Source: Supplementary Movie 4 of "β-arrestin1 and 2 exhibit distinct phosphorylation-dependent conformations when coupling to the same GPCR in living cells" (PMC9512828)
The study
The authors compare how the two β-arrestin isoforms bind the same receptor in living HEK293-derived cells. They use normal arrestins, mutants lacking the finger-loop region (dFLR), and cells lacking the receptor kinases GRK2, 3, 5 and 6.

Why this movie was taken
It is one of six live confocal movies showing arrestin and receptor location when the receptor is stimulated with the agonist PTH(1-34), 100 nM in the paper's imaging. Blue is PTH1R-CFP, green is β-arrestin-YFP, red is the early endosome marker Rab5-mCherry. The file has no detailed caption; from the order of the movies this is probably unmutated β-arrestin2 in β-arrestin1/2 double knockout cells, but that is not certain. Single merged panel, 27 frames; printed clock 0 to 780 s, so about 30 s per frame. Exact moment of agonist addition is not stated. Scale bar 10 µm.

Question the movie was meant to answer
Does the distribution of receptor, β-arrestin and Rab5 change after agonist, and if so when, where, and do any of them overlap?

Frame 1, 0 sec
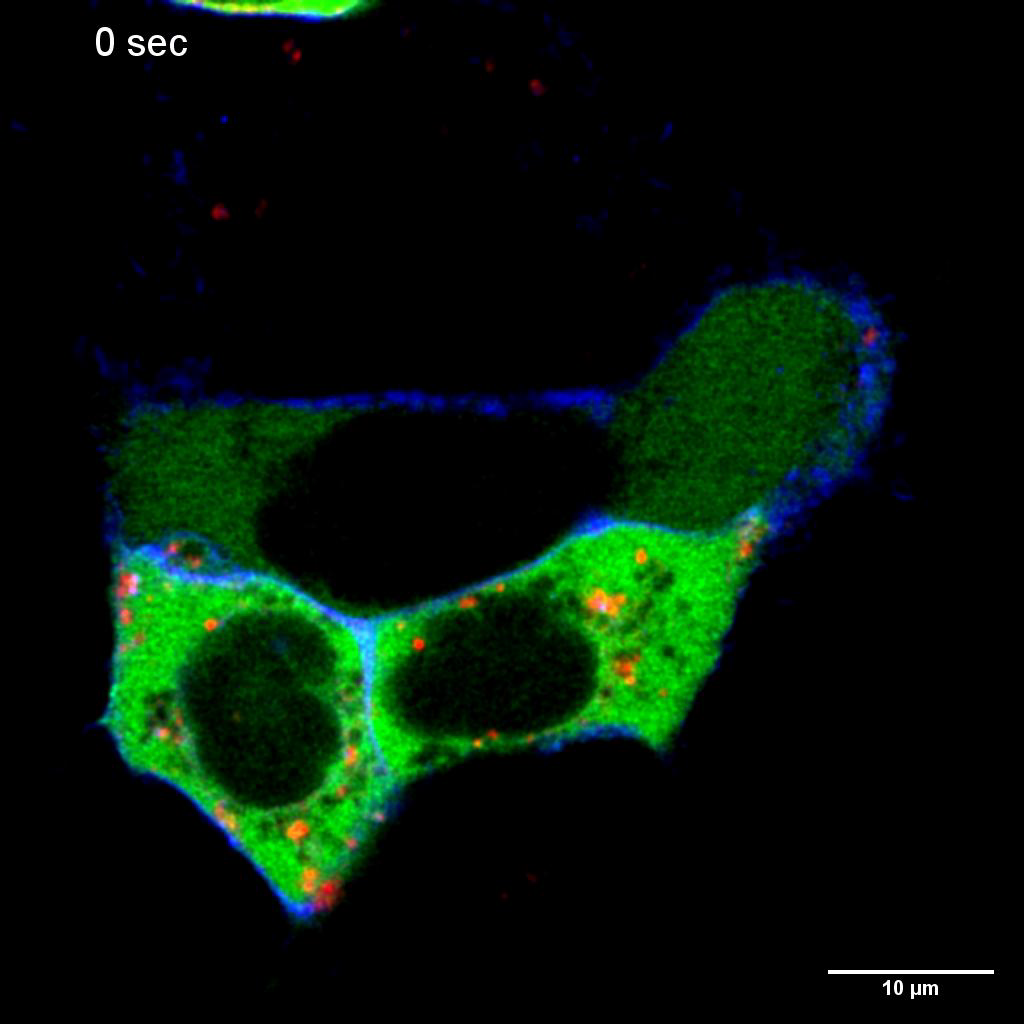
PTH1R is a class B GPCR that sits in the plasma membrane and senses parathyroid hormone. Once agonist holds it active, it signals through G proteins, and GRKs phosphorylate its C-terminal tail. β-arrestin, a soluble cytosolic protein, then docks on the phosphorylated tail and can also insert its finger loop into the receptor core. From other work, this bound arrestin links the receptor to clathrin and AP2, and internalised receptor reaches Rab5-positive early endosomes, often with arrestin still attached. The movie asks when and where arrestin and receptor make that journey.

The cells look unstimulated, or not yet responding. PTH1R-CFP outlines their surfaces and is strongest where neighbours touch, probably because two membranes lie together there. β-arrestin-YFP fills the cytosol evenly, without a rim that clearly exceeds it, and is expressed far less in the upper cell than in the two below. It is largely kept out of the nuclei, which fits β-arrestin2, known to carry a nuclear export signal. Rab5-mCherry marks scattered endosomes, some clustered beside the nuclei. A few already contain receptor signal, probably from basal turnover. Their apparent overlap with arrestin could simply be surrounding cytosolic arrestin, so it is not yet evidence of recruitment.

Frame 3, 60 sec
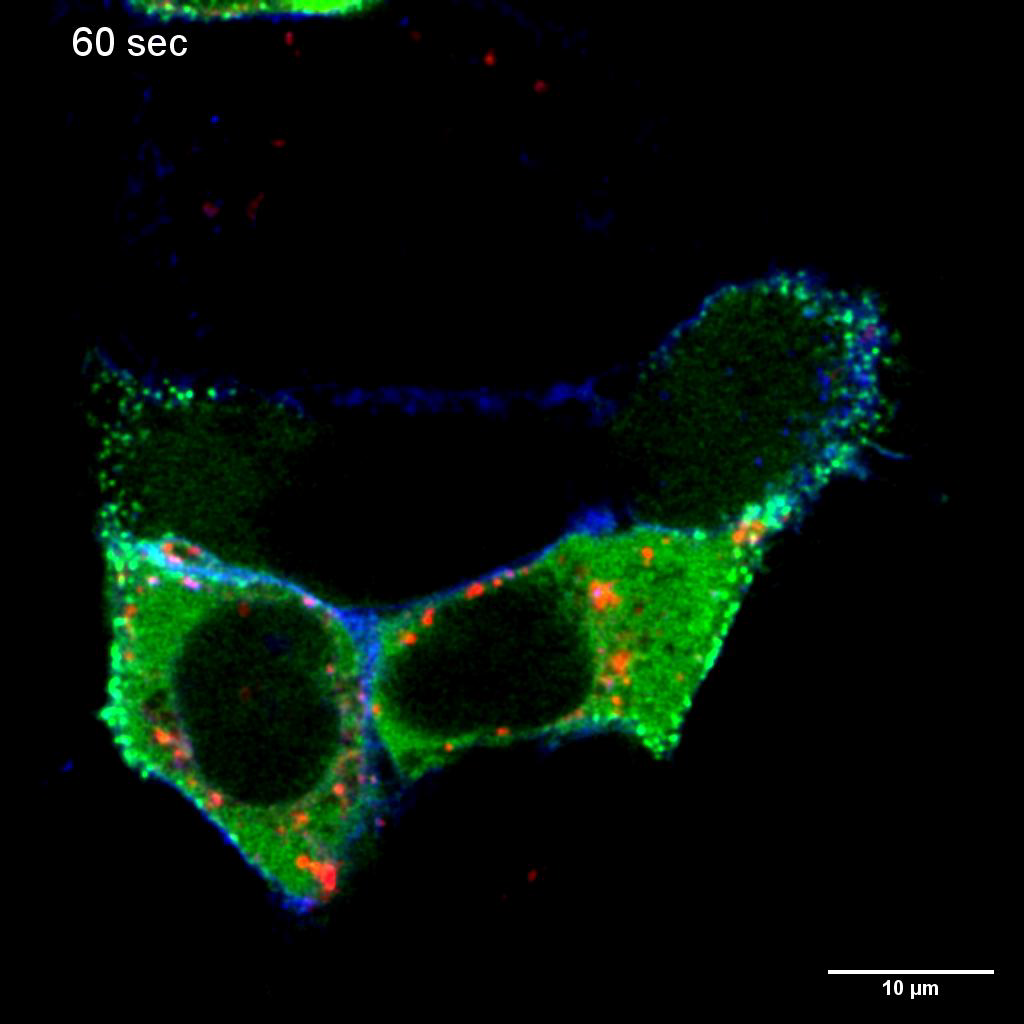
The agonist has reached the cells, and β-arrestin is leaving the cytosol for the plasma membrane. Faint arrestin puncta appear at cell edges by 30 s and are bright and numerous by 60 s, while the cytosolic pool dims. Bleaching alone would not brighten the edge. The upper cell loses proportionally most, probably because its scarce arrestin is outnumbered by active receptors, whereas the two lower cells keep a large reserve.

PTH1R-CFP still outlines the surface, so arrestin is coming to the receptor before any obvious bulk internalisation. Its gathering into spots, rather than a smooth rim, suggests that arrestin-receptor complexes are collecting in clathrin-coated pits, though clathrin is not labelled. Recruitment is uneven: it favours outer edges, while the deep junction between the lower cells and some free membrane remain mainly receptor-positive. Slower agonist entry might explain the junction, but not the free membrane. Most new puncta lack Rab5, so early endosomal delivery is not yet evident.

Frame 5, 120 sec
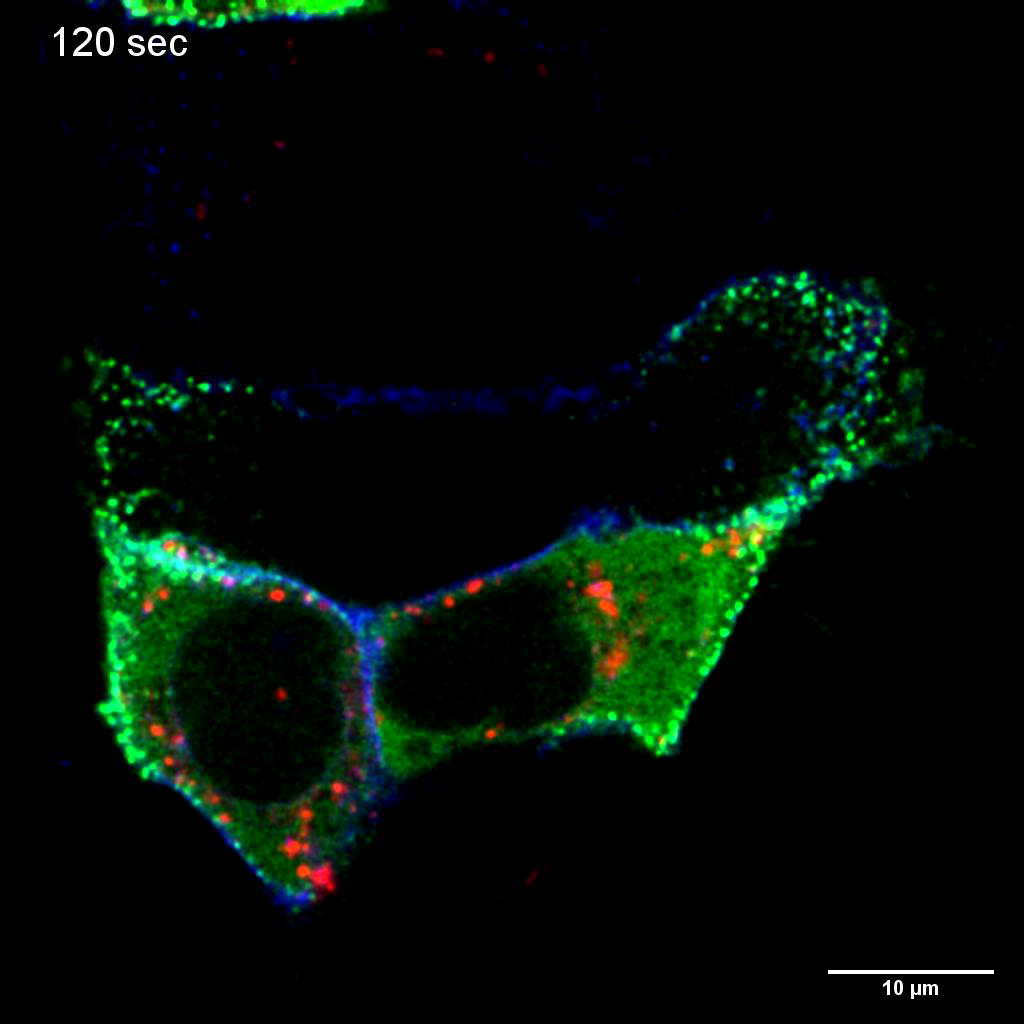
The upper cell has nearly exhausted its soluble β-arrestin. Its cytosolic haze is largely gone by 90 s and essentially absent at 120 s, while membrane puncta multiply. Its middle upper margin still shows PTH1R with little arrestin. This would fit a local shortage of arrestin, but the cytoplasm is squeezed thin over the nucleus there, and a neighbour without visible arrestin may lie against it and own some of that receptor. The lower left cell's cytosol dims to about 40% of its starting signal and the lower right cell's to about 65%, so both still have reserve.

Recruitment is also spreading: puncta now dot the lower left cell's formerly receptor-only lower margin, so part of the earlier unevenness was delay. The deep junction between the lower cells still lags.

Arrestin puncta now lie further inside the upper cell's outer lobe and in a thicker band beneath the lower left cell's outer edge. These could be newly pinched-off vesicles or pits on membrane lying flat in the focal plane. Most remain Rab5-negative, and the few overlaps sit at crowded contacts, so endosomal arrival is unproven. The upper cell also spreads, its outer lobe advancing about 2 µm with faint ruffles that carry arrestin and receptor, possibly an actin response.

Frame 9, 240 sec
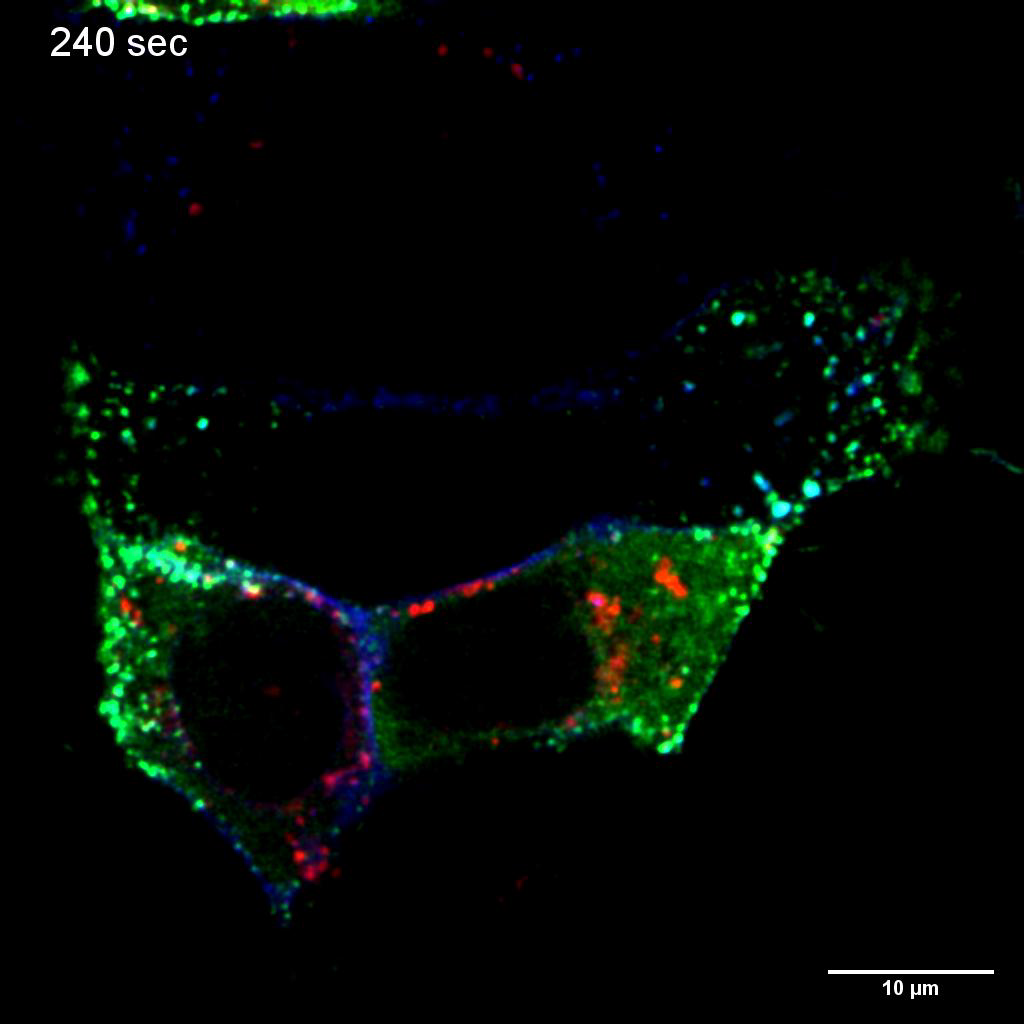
The cells now appear to be internalising PTH1R with β-arrestin still attached. In the upper cell's outer lobe, arrestin puncta stay about equally numerous from 120 to 210 s and only begin to thin by 240 s. By 210-240 s larger bodies carrying strong PTH1R and arrestin signals together have appeared, several well inside the margin, while the lobe's receptor outline fades. This favours endocytic vesicles over flat-lying pits. Vesicle fusion probably explains the coarsening, though individual mergers are not resolved, and some bodies at the contact could still be membrane clusters.

The lower left cell has lost much more soluble arrestin, and its puncta reach deeper beneath the outer edge. A spot near its upper contact and a few beside its nucleus now combine all three labels. About half of its Rab5 endosomes coincide with an arrestin focus, against about a quarter to a third expected by chance, which is the first good sign of early endosomal arrival. In the lower right cell the overlap is weaker, and most Rab5 endosomes there lack concentrated arrestin. The upper cell shows so little Rab5-mCherry that unlabelled vesicles there do not rule out early endosomes. The lower right cell's cytosolic signal has also fallen, to about 40% of its start, but it holds the largest remaining pool. The deep junction remains arrestin-poor.

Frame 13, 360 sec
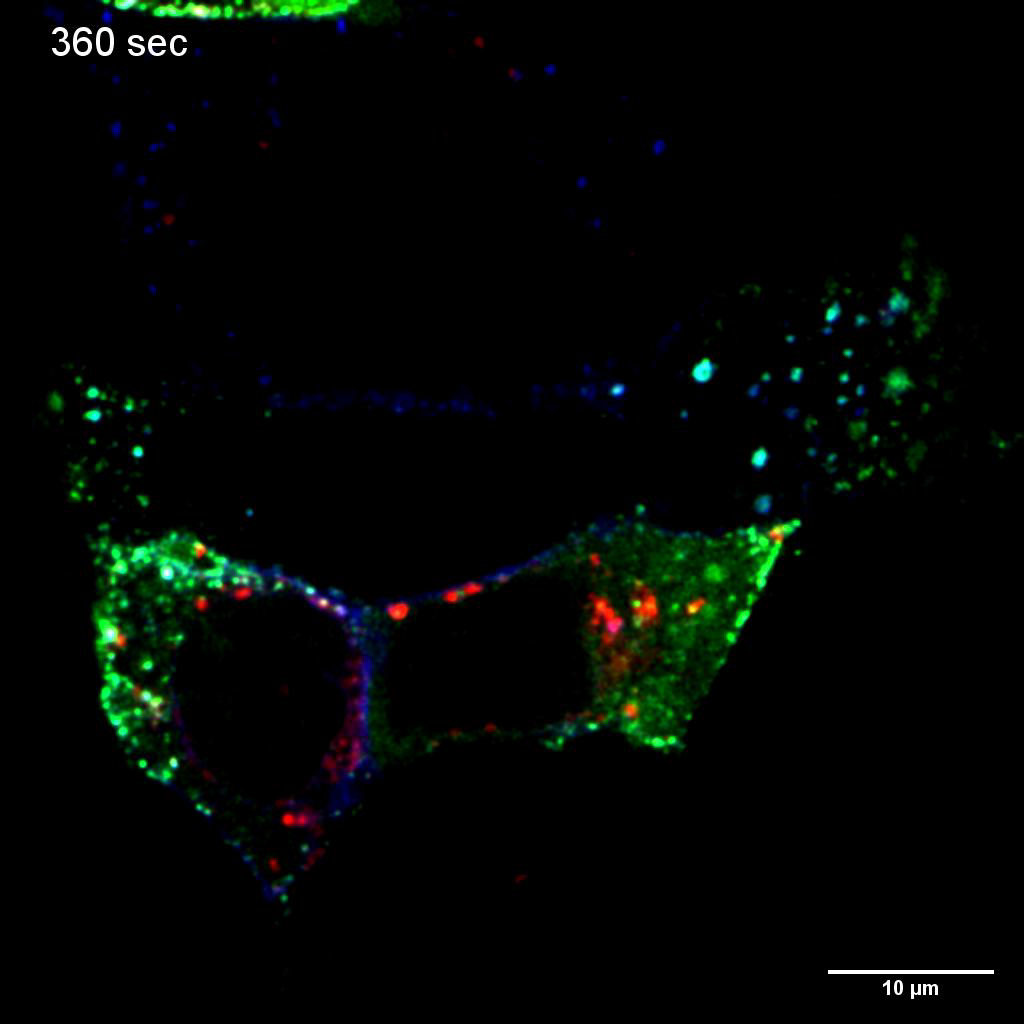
The upper cell is now gathering internalised PTH1R and β-arrestin into fewer, larger endosome-like bodies. Its outer-lobe puncta have fallen by almost half since 210 s. Two bright bodies sit side by side in this lobe at 330 s, and one larger body occupies their place at 360 s. This is probably a fusion, though tight clustering or a focus shift could look similar. The large bodies that touched the lower right cell also give way to ones farther inside by 330-360 s, which hints at endocytic vesicles, although bodies moving in or out of focus could do the same. Persistent dual signal suggests arrestin stays with the receptor after uptake.

Early endosomal delivery is better supported in the lower cells. In the lower left cell, about two-thirds of Rab5 endosomes now coincide with an arrestin focus, roughly twice the chance level or more, beneath the outer edge and beside the nucleus, and most of these carry receptor too, while its cytosolic arrestin dims further. In the lower right cell, small arrestin foci appear within the Rab5 cluster, brighter than the surrounding cytosol, and overlap is also above chance though about half its Rab5 endosomes or more still lack arrestin. The deep junction remains receptor-rich and arrestin-poor.

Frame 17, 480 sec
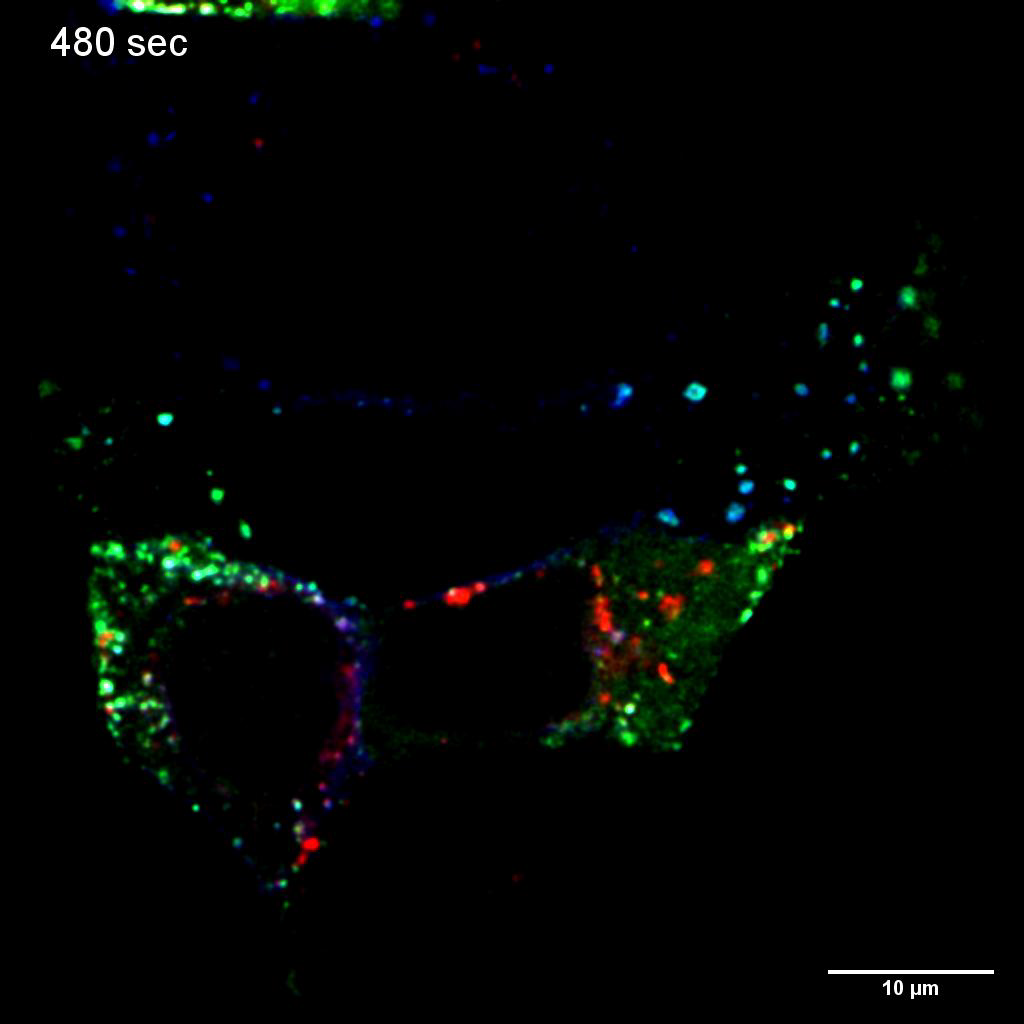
Receptor and β-arrestin are now maturing into recognisable endosomes in the upper cell. Its largest persistent body, about 1.2 µm across, shows a dim centre from 420 s, so PTH1R and arrestin probably line the limiting membrane around a lumen. Arrestin thus appears to stay with the receptor minutes after uptake, which fits the slow exchange of β-arrestin2 (arrestin3) on activated PTH1R measured elsewhere (PMC5103873). The lumen is better evidence for an endosome than position, since similar bodies lie beside the lower-right contact again at 450-480 s. Small puncta keep thinning in both side lobes, and in the one above the lower left cell a bright body, probably the same one throughout, shifts inward about 3-4 µm between 390 and 480 s, perhaps along microtubules. Some bodies are receptor-rich with little arrestin, from scarcity, dissociation or YFP bleaching.

The lower right cell's cytosol keeps dimming, partly through recruitment and probably partly through bleaching, and receptor-arrestin foci appear beside its Rab5 cluster from about 390-420 s. Rab5-arrestin overlap at single spots there comes and goes, suggesting brief contact or partial delivery. The deep junction stays receptor-rich and arrestin-poor.

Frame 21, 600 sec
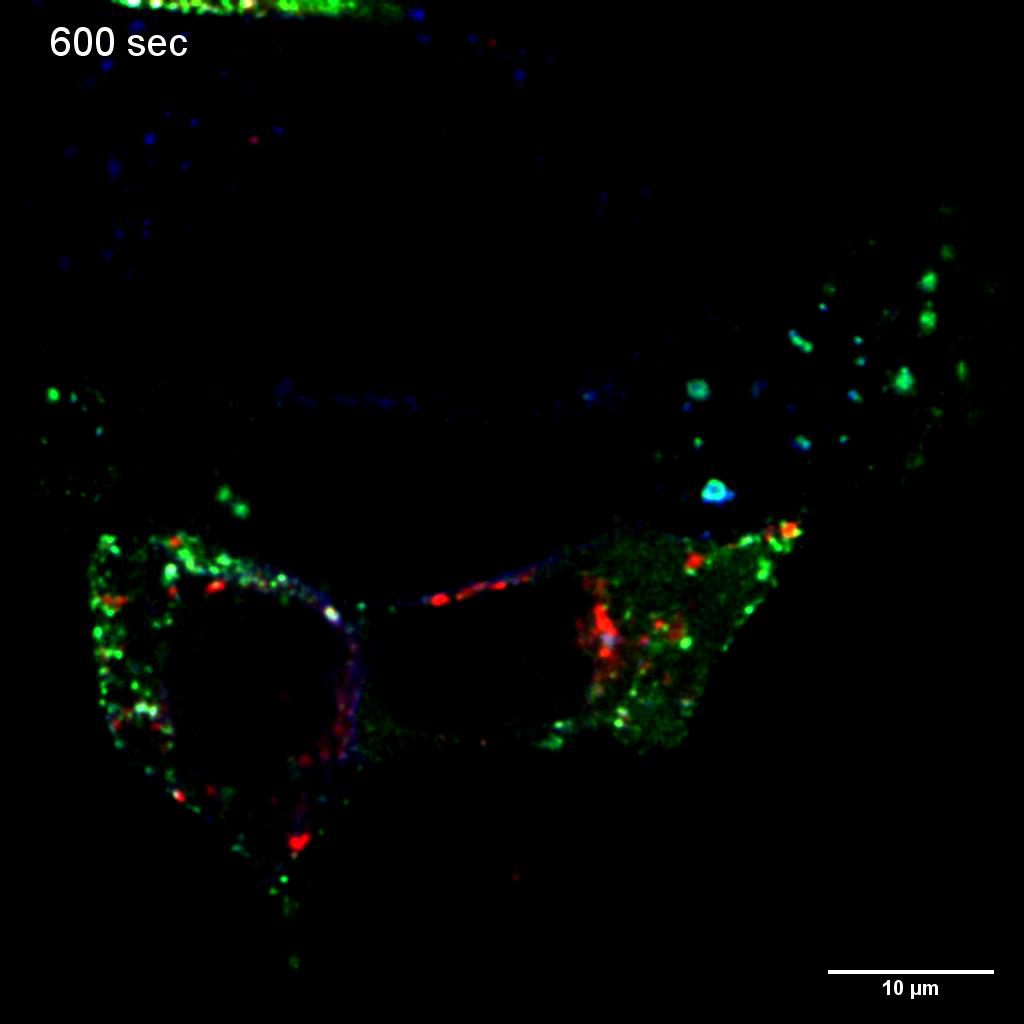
The upper cell is consolidating its internalised PTH1R and β-arrestin into larger endosomes. Several separate bodies beside its contact with the lower right cell draw together by 510 s, become a bright lobed cluster by 540-570 s, and leave one dominant body about 1.5 µm across at 600 s. Receptor and arrestin ring its dim lumen, with a receptor-rich knob at one side. Successive fusion is the best explanation for the body. The knob is most simply a docked vesicle, because a separate receptor-rich vesicle lies beside the cluster at 540-570 s and no longer stands apart at 600 s. This also identifies at least some bodies at that contact as endosomes, not membrane clusters. The older ringed endosome dims and loses its clear ring at 570-600 s, probably partly by leaving focus. Its receptor signal falls more than its arrestin signal as it blurs, so focus alone may alter the apparent mix of the two, and the fading does not show arrestin release.

The lower right cell's cytosol becomes dimmer and more granular as arrestin foci accumulate, including one against Rab5 endosomes at 570-600 s. In the lower left cell, a triple-labelled spot near the upper junction is bright through 540-600 s, strengthening the case for early endosomal delivery. Many Rab5 endosomes still lack arrestin, and the deep junction's receptor signal fades without bright arrestin foci there, in step with the whole field and so possibly through bleaching.

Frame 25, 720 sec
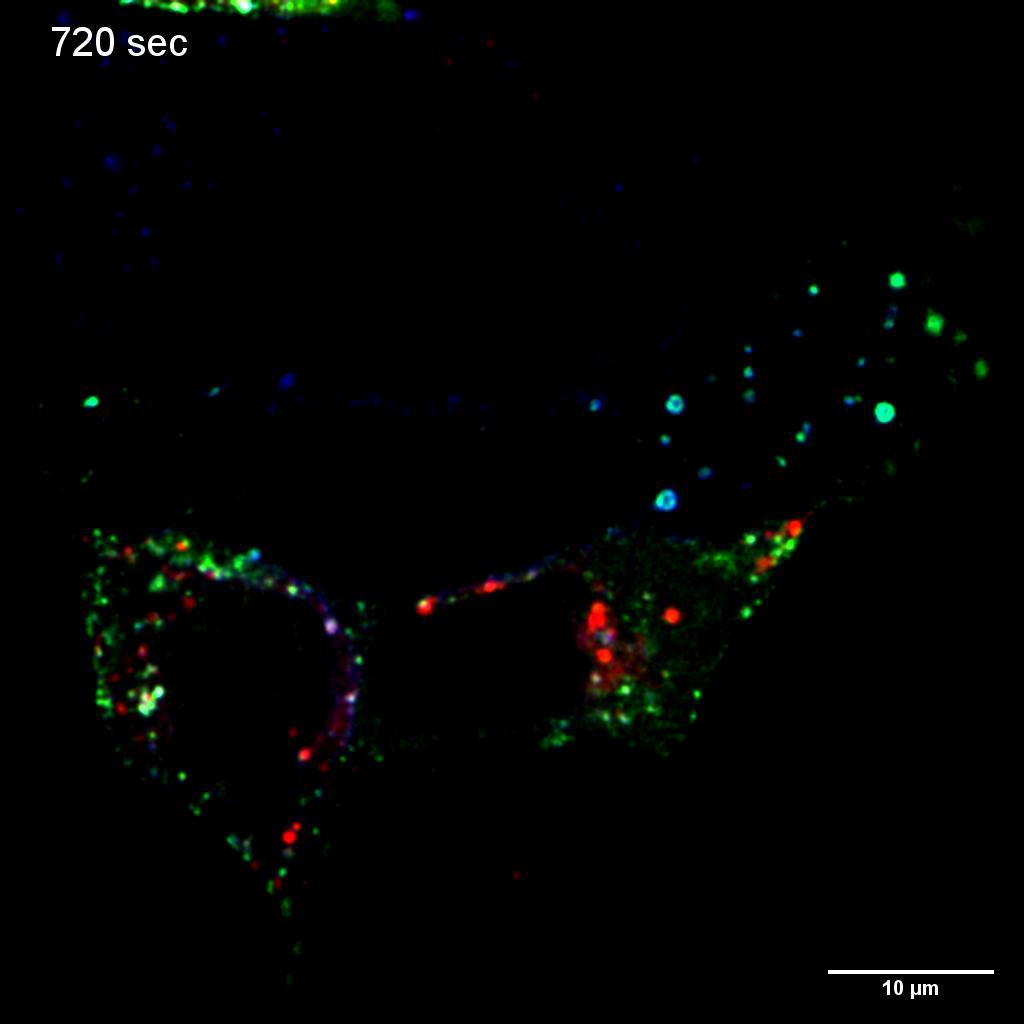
The upper cell is holding PTH1R and β-arrestin together on mature endosomes. Beside its lower right neighbour, the fused body separates from its receptor-rich knob, which lies as a free vesicle nearby at 630 s, and rounds into a clear ring while moving about 3 µm inward. Contact without full fusion explains this best. The older ringed endosome brightens again by 630 s, supporting defocus for its earlier fading. Both rings carry more receptor relative to arrestin than the outer-lobe bodies, but their mix fluctuates from frame to frame without a steady trend, so gradual arrestin release is not shown. Focus contributes: one hazy, arrestin-rich lobe body sharpens at 660 s and then shows clear receptor signal too.

The lower right cell's cytosolic haze dims further, leaving foci near the Rab5 cluster and tip; recruitment and bleaching cannot be separated here. In the lower left cell, arrestin-receptor bodies cluster beside the nucleus, some against or overlapping Rab5, as outer-edge puncta thin.

Discrete arrestin foci now appear along the deep junction, first weakly at 660 s and brightly by 690-720 s. The brightest of them carries receptor and Rab5 as well, so it is probably an early endosome lying against the junction. These foci may therefore be cargo arriving there rather than late recruitment to the junctional membrane.

